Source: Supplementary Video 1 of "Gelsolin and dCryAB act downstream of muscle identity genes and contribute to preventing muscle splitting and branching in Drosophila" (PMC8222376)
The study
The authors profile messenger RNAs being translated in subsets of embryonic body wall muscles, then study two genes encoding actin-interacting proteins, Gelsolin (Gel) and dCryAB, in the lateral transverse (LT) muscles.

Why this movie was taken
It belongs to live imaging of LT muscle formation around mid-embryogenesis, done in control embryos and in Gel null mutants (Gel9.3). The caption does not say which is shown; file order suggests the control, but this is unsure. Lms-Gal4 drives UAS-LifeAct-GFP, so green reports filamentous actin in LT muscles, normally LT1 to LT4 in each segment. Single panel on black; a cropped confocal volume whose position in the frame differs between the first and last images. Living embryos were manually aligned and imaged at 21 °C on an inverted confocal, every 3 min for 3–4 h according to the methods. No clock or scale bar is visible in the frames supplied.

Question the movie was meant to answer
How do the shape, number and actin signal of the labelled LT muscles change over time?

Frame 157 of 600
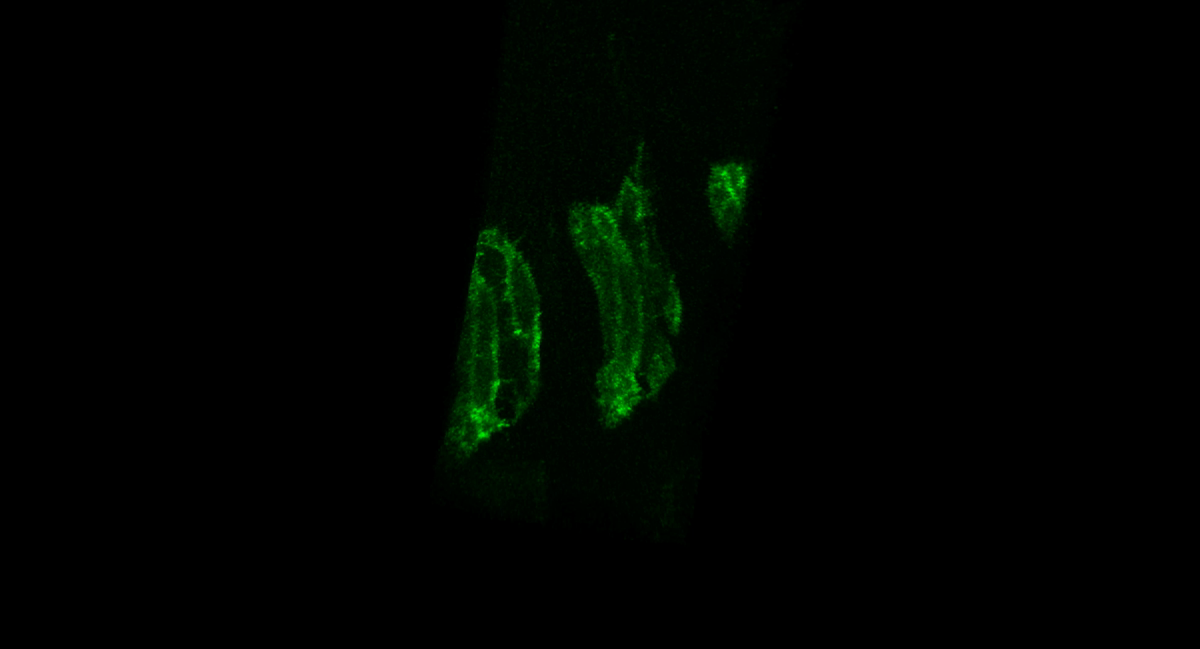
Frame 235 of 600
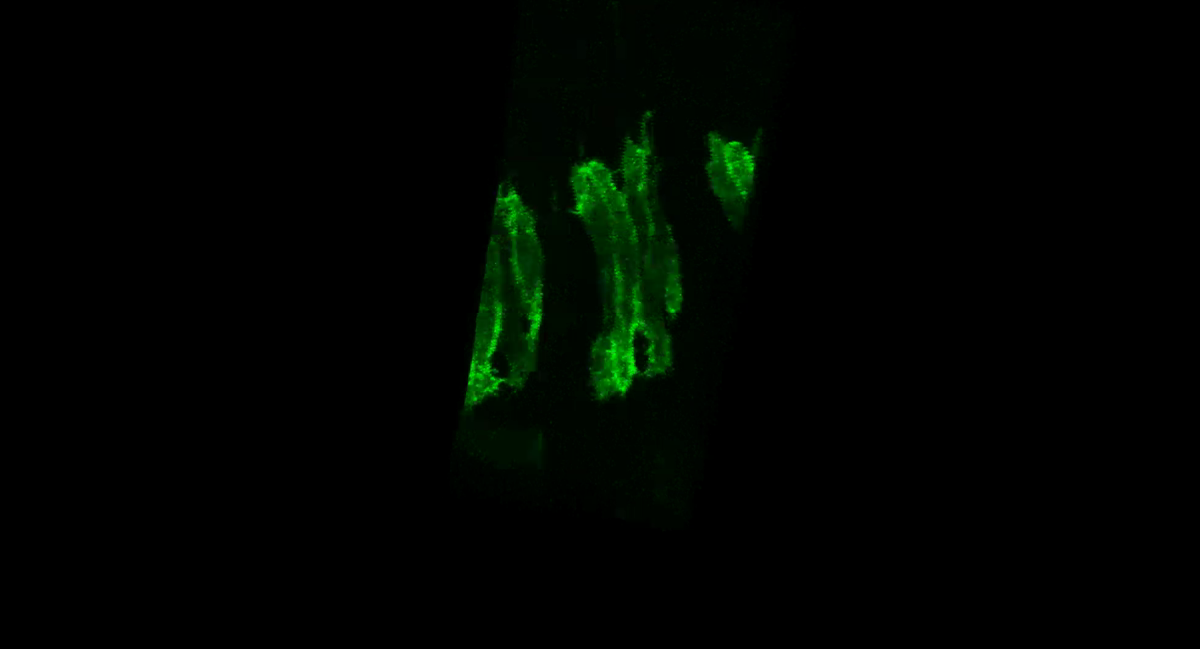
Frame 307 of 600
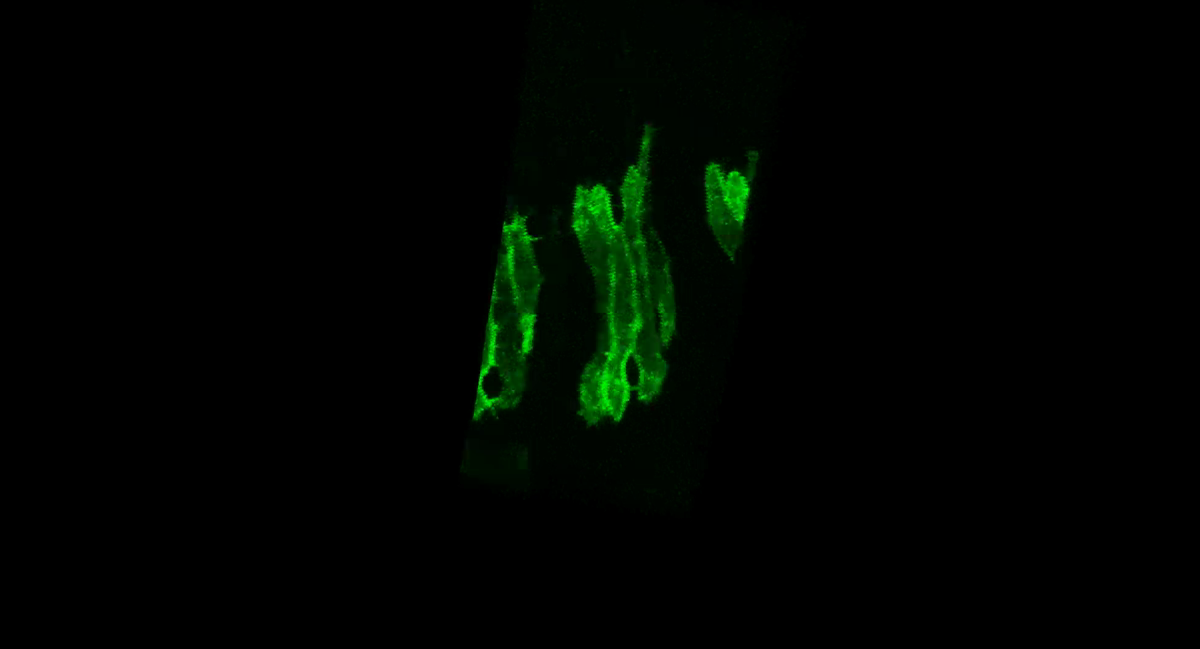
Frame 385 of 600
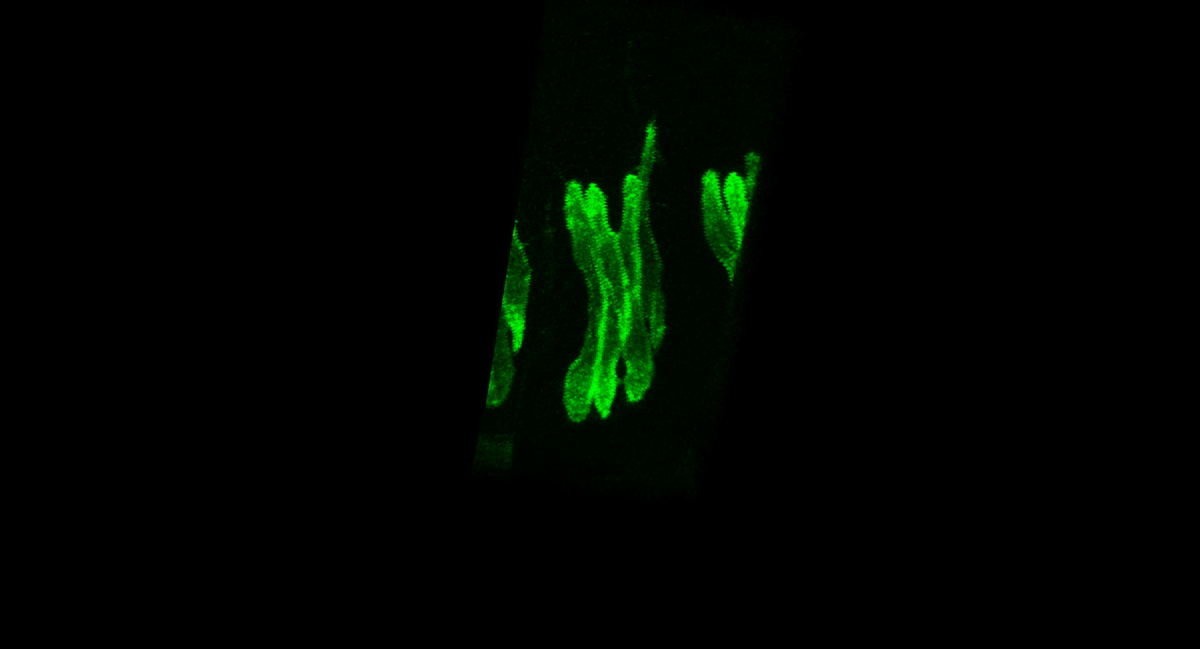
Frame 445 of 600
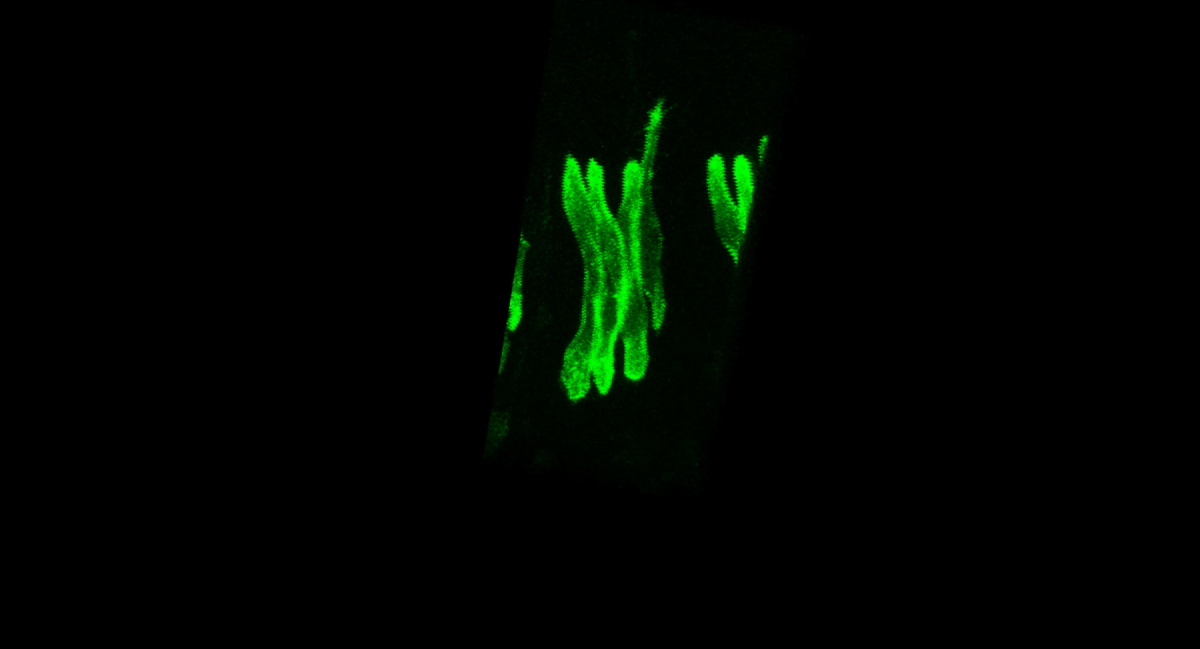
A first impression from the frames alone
Sibling myotubes seem to separate from an enclosed hole at one end but from the tip at the other. Seen: a dark, actin-rimmed hole is present in the edge-cropped cluster by about 153-157. A small round one is clear in the middle cluster by about 187. In the middle cluster it enlarges and lengthens, stays closed by a thin terminal bridge, narrows, and becomes an open cleft by about 442-445. At the opposite end the same pair separates by a notch that deepens inward from the tips. Inference: one end may lose adhesion inside the contact first while the tips stay tethered, or an unlabelled cell or tracheal branch may pass between the myotubes. The repeat in two clusters and the possibly earlier appearance in the cropped one argue against a random hole. The notes mention the gap but not the contrast between the two ends.

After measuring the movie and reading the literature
A bridged nerve gap between two fly muscles
In one developing fly embryo, the gap between the lower ends of two neighbouring muscles, where the source paper places the motor nerve, began as an open notch, looked closed into a window for a while by a thin actin-labelled strand, and then opened again.

No nerve or membrane marker and no z-stack exist for this embryo, so what fills the gap, and whether the strand touches anything, cannot be tested. The full sequence below is seen in one cluster of one embryo.

Lateral transverse (LT) muscles grow side by side and must leave room for the motor nerve. The first reader saw a dark, actin-rimmed hole between the second and third fibres at one end and thought the pair might be separating from inside their contact while the tips stayed tied.

The hole is real. The file holds 100 time points. The hole is ringed at 32 of 34 points from tp39 to tp72 and at 0 of 17 afterwards, whatever the smoothing. At tp49-72 the dorsal notch of the same pair is open, so the ends differ then; but at tp39-48 it too is crossed by strands, at 6 of 10 points.

The sequence was only partly right. Before any ring, the ventral ends already stood apart: 0 of 4 points enclosed at tp20-23, with brief closures before the lasting one. Later closed frames dimmed to early brightness still scored as closed in 160 of 160 trials, so dimness alone does not explain this. The bridge does start at the tip, as the reader said (tp39-43), but from tp49 the third fibre's end lies well beyond it (28-35 px against 8-16 px).

The paper names the gap. In wild type the dorsal SNa branch grows 'within a gap between the ventral extremities of LT2 and LT3', and Fas2 shows it there (Fig 3I). In a control embryo Connectin runs along the LT2/LT3 contact and splays at the gap's upper limit (Fig 4F). The reader's alternative, an unlabelled structure passing between the myotubes, is thus the better supported half, by inference.

Evidence against a general rule: the second, cropped cluster is ringed earlier, has a broad terminal rim and leaves the frame before reopening. The Gel mutant's equivalent gap is enclosed at only 6 of 32 points. One embryo per genotype allows no comparison.

Of the papers opened, the source is nearest; it shows the gap in fixed embryos but not strands closing and reopening it. PMC6127725 imaged LT tips live and found filopodia that decline at attachment, which could explain the strand's loss. Depth overlap remains possible.

Verdict: an ordinary anatomical gap with one modest new detail, a temporary actin-labelled bridge. Two-colour imaging of muscle membrane and SNa axons would test what it touches.

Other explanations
1. Loss of adhesion inside a contact with tied tips (the reader's first idea). For: 32/34 points enclosed at tp39-72; the bridge is terminal at tp39-43 and the cropped rim looks terminal. Against: an open notch came first (0/4 enclosed at tp20-23; brightness control). About 15%.

2. Projection overlap: fibres apart, with a strand or lamella at another depth. For: only projections. Against: narrow, 25/26 points, moves with the fibres. Not excludable, about 30%; compatible with the gap's identity.

3. A late-fusing myoblast at the ventral end. For: a small lobed body at the ventral end of the third fibre at tp20-30; fusion goes on at this age. Against: nothing fills the hole. No nuclear marker, untested. About 10%.

4. Trachea or another unlabelled cell. Untested; the paper places SNa here. About 10%.

5. Noise, compression or drift. After tp39 rejected (four smoothing scales, floor 9% of wall). Before tp32 still a concern.

Rivals 2-4 can coexist with the main explanation.

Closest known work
PMC8222376 (source; opened): nearest. Same LT2/LT3 ventral gap with SNa in it, in fixed embryos. Left as new: only the time course of strands across it, in one cluster.

PMC6127725 (passages opened): live LT tips; filopodia form at stage 15-16 and decline with integrin-based attachment. Same muscles and similar loss of protrusions; it pools the three tips as hard to separate, and the passages read do not mention strands across this gap.

PMC8762229 (passages opened): filopodia and laminin, mainly VL1; no such gap in the passages read.

PMC8883443 (opened): no match for SNa or LT2.

PMC4256407 (not opened; abstract): F-actin filopodia in myoblast fusion in pharyngeal muscles.

Muscle 'myopodia' meeting motor axons are recalled from memory; the search found no paper, so this is only a lead.

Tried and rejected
A first automatic hole finder jumped to other basins when the gap was open; replaced by hand-seeded positions with darkest-pixel flood barriers, checked at four smoothing scales. My first statement that the bridge is 'not terminal' was too wide: it is terminal at tp39-43. 'Hole born inside the contact' not supported: 0/4 points enclosed at tp20-23. 'Dorsal end never bridged' rejected: 6/10 points at tp39-48. Dimness as the cause of the early open state rejected (160/160 trials). Control-versus-mutant difference not claimed: one embryo each, stages not matched, mutant seeds drift (tp17-20 floors at 0.34-0.53 of wall are not the gap). Searches on SNa and Connectin returned nothing on this gap.

